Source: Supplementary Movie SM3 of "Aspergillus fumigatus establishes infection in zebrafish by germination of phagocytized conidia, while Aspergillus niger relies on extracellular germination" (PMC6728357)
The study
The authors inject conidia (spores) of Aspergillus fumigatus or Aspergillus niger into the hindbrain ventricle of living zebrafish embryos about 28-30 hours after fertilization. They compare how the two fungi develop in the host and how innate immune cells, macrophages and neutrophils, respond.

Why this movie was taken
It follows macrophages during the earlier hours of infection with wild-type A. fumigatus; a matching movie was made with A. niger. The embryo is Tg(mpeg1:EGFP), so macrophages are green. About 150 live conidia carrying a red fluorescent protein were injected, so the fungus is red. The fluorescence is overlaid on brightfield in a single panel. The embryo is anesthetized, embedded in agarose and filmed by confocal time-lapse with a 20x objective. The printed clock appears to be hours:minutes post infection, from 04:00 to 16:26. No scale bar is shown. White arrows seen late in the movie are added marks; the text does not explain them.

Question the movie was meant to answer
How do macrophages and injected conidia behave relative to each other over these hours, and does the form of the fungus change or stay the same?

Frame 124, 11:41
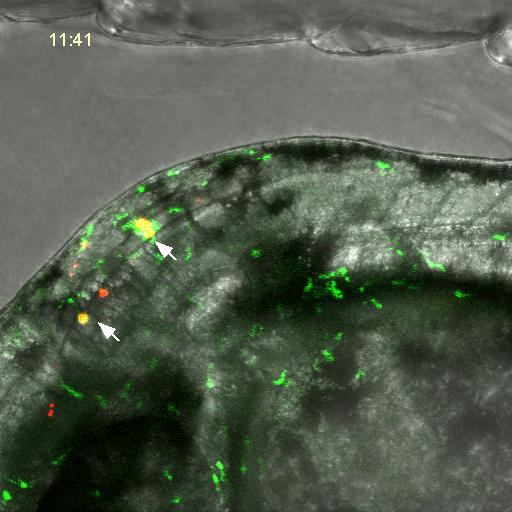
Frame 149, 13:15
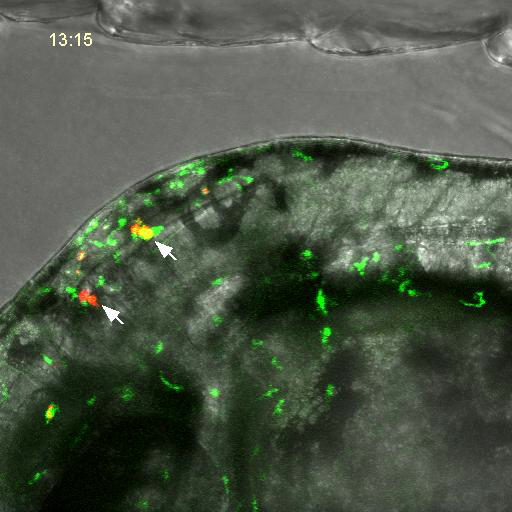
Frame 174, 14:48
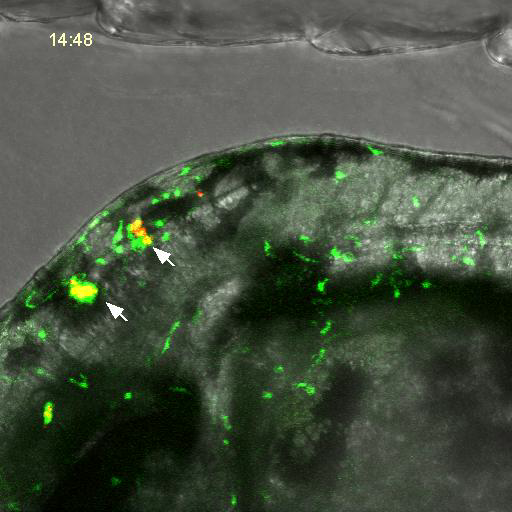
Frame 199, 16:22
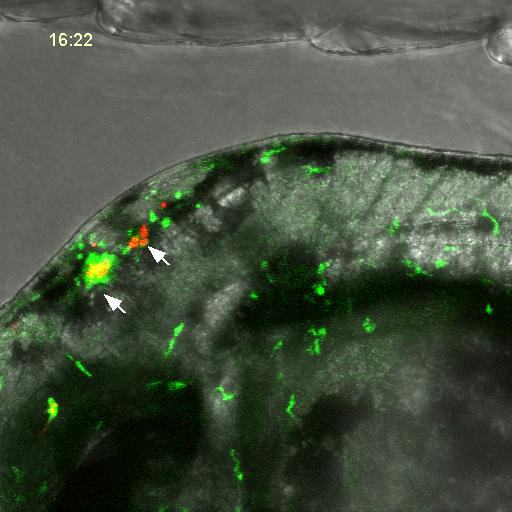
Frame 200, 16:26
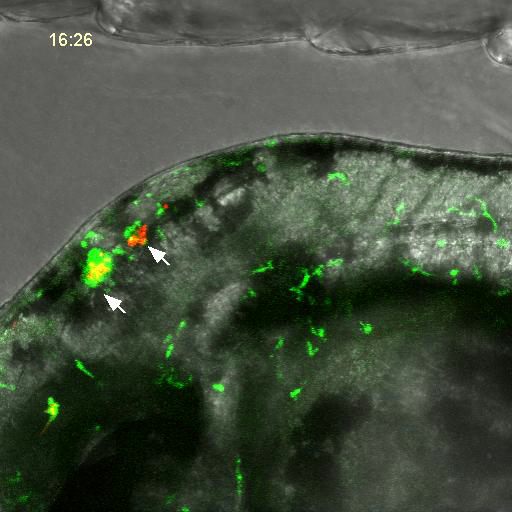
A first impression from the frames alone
The only likely germ tube comes from the spore group macrophages reached last. Seen: two conidia near the eye have no macrophage signal until a macrophage reaches them at about 12:18-12:30. From about 15:00 a thin fungal streak lengthens along one line to roughly the length of the spore-laden body, and its outer part often lies beyond the macrophage signal. Clusters gathered earlier show no filament. Known: macrophages can inhibit A. fumigatus germination in zebrafish. Inference: spores left free for about eight hours may already have been committed to germinate, so the timing of uptake, not just uptake itself, may decide fungal form. One streak in one embryo makes this a hypothesis. Site, depth or chance could also explain it, and filaments inside dense clusters would be hard to see.

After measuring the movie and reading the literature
Engulfed fungal spores sprout earlier than authors noted
In one zebrafish embryo, one small group of mould spores beside the eye, reached by a macrophage about 12.4 hours after infection, showed a thin filament by about 15.7 hours, although the authors wrote that no germination was detectable in this movie.

First, what cannot be settled: whether late uptake decides fungal form needs many conidia with known uptake and germination times, and proof of a germ tube needs a wall stain and z-stacks. This movie gives one event in one group in one embryo.

Beside the eye, away from the main clusters, lie about three red conidia. In sampled frames they have no macrophage signal from the start of filming until 12:18; by about 12:26 a macrophage is on them. From about 14:35 its lower end stretches, and faint red lies along that tail, though close to the red bleed of ordinary macrophages. At 15:41-15:45 the green retracts and a thin red line remains: 28-40 pixels redder than green, against none in a control patch or in the same patch before uptake. In later frames green again covers much of it (4-24 such pixels), but the line stays visible to the end. Spore-to-tip distance roughly triples, from about 10 to 32 pixels, partly through movement of the spore body, with a noisy trace.

I read this as a probable germ tube (about 80%). Timing matches the authors' figure for embryos lacking phagocytes, about 14 h, but growth is slower than their roughly 20 um/h; shape resembles their 30 h image of a hypha stretching a macrophage. Germination after phagocytosis is not new; it is the paper's central claim. What is notable is that the legend for this movie says no germination was detectable, and text and model place it at 24-48 h. This one event would be about eight hours earlier.

The reader's idea that late uptake decided fungal form cannot be judged, and what counts exist lean against it. 'Reached last' is not right as stated: another spot remained free at 13:00 or later, then joined a cluster with no visible filament, and an isolated, mostly red spot stayed round to the end, so 1 of 3 shows a filament. The clusters are saturated, so filaments inside could be missed. Asynchrony, visibility, small spore load or few attending macrophages explain one event as well. None of the 5 other movies opened tests it: SM1 and SM12 show germination outside cells or without phagocytes, SM5 starts at 24 h, SM4 and SM9 lack a macrophage label.

Searches found work on macrophages inhibiting germination, but nothing in the titles and abstract openings relating each conidium's uptake time to its fate. Only the source paper was opened, so this absence is weak.

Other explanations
Why this group, if it is a germ tube: 1. Late uptake permitted germination (the reader's idea): about 15%. For: the one visible streak comes from a late-engulfed group, with timing like that in embryos without phagocytes. Against: only 1 of 3 late-free or mostly red spots/groups shows a filament, and cluster filaments could be hidden.
2. Ordinary asynchronous germination or visibility bias, the isolated group being the only place a filament can be resolved: about 60%. For: clusters are saturated masses and about 3 conidia are easy to resolve. Against: the isolated upper spot, also easy to see, shows none.
3. Few macrophages, small spore load, or site and depth: about 25%. For: one macrophage holds it, while clusters are ringed by many. Not separable from 1 here.
Not a germ tube: 4. Macrophage tail, spectral bleed or codec smear: about 15%. For: frames 171-186 lie inside the green tail, near bleed level; few red-only pixels at frames 190, 199, 200. Against: red-only line at frames 188-189 and the line at frame 200.
5. Red material dragged by an unlabelled cell: about 5%. Against: thin, straight, anchored, lengthening.

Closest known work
Nearest paper opened: PMC6728357 (the source; the only paper opened). Same: germination from phagocytosed A. fumigatus in zebrafish. Different: placed at 24-48 h and declared not detectable in SM3. What is left as new is one probable event at about 15.7 h in that movie, with its macrophage contact filmed.
Search results only, not opened: PMC6091969: macrophage clusters around A. fumigatus spores in zebrafish inhibit germination; the part of the abstract shown does not mention uptake time. PMC10863406: zebrafish macrophages and hyphal growth; the part shown does not mention uptake time. PMC3272006: A. fumigatus and A. terreus compared in alveolar macrophages, titled 'Persistence versus Escape'. PMC3414738: germination inside avian macrophages, inhibited in over 95% of conidia. PMC7825634: A. fumigatus germination is inherently asynchronous, which supports the chance explanation.

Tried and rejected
Bleed-through from GFP: rejected for frames 188-189, not for the faint red inside the tail at frames 171-186. Earlier macrophage contact of the eye group: no co-localised green in sampled frames before 136; contact before 04:00 or between sampled frames cannot be excluded. Other germ tubes in SM3: none found by eye in the two clusters, the isolated upper spot or the left edge, where a small elongated red body moves and looks carried. An elongated red body beside the eye in SM9 (glfA mutant, with neutrophils) was not used, because macrophages are unlabelled and it is already elongated near 9 h. Growth in microns is approximate because the published bars disagree. Test of uptake time against germination across conidia: could not be run (one event, clusters unresolved).

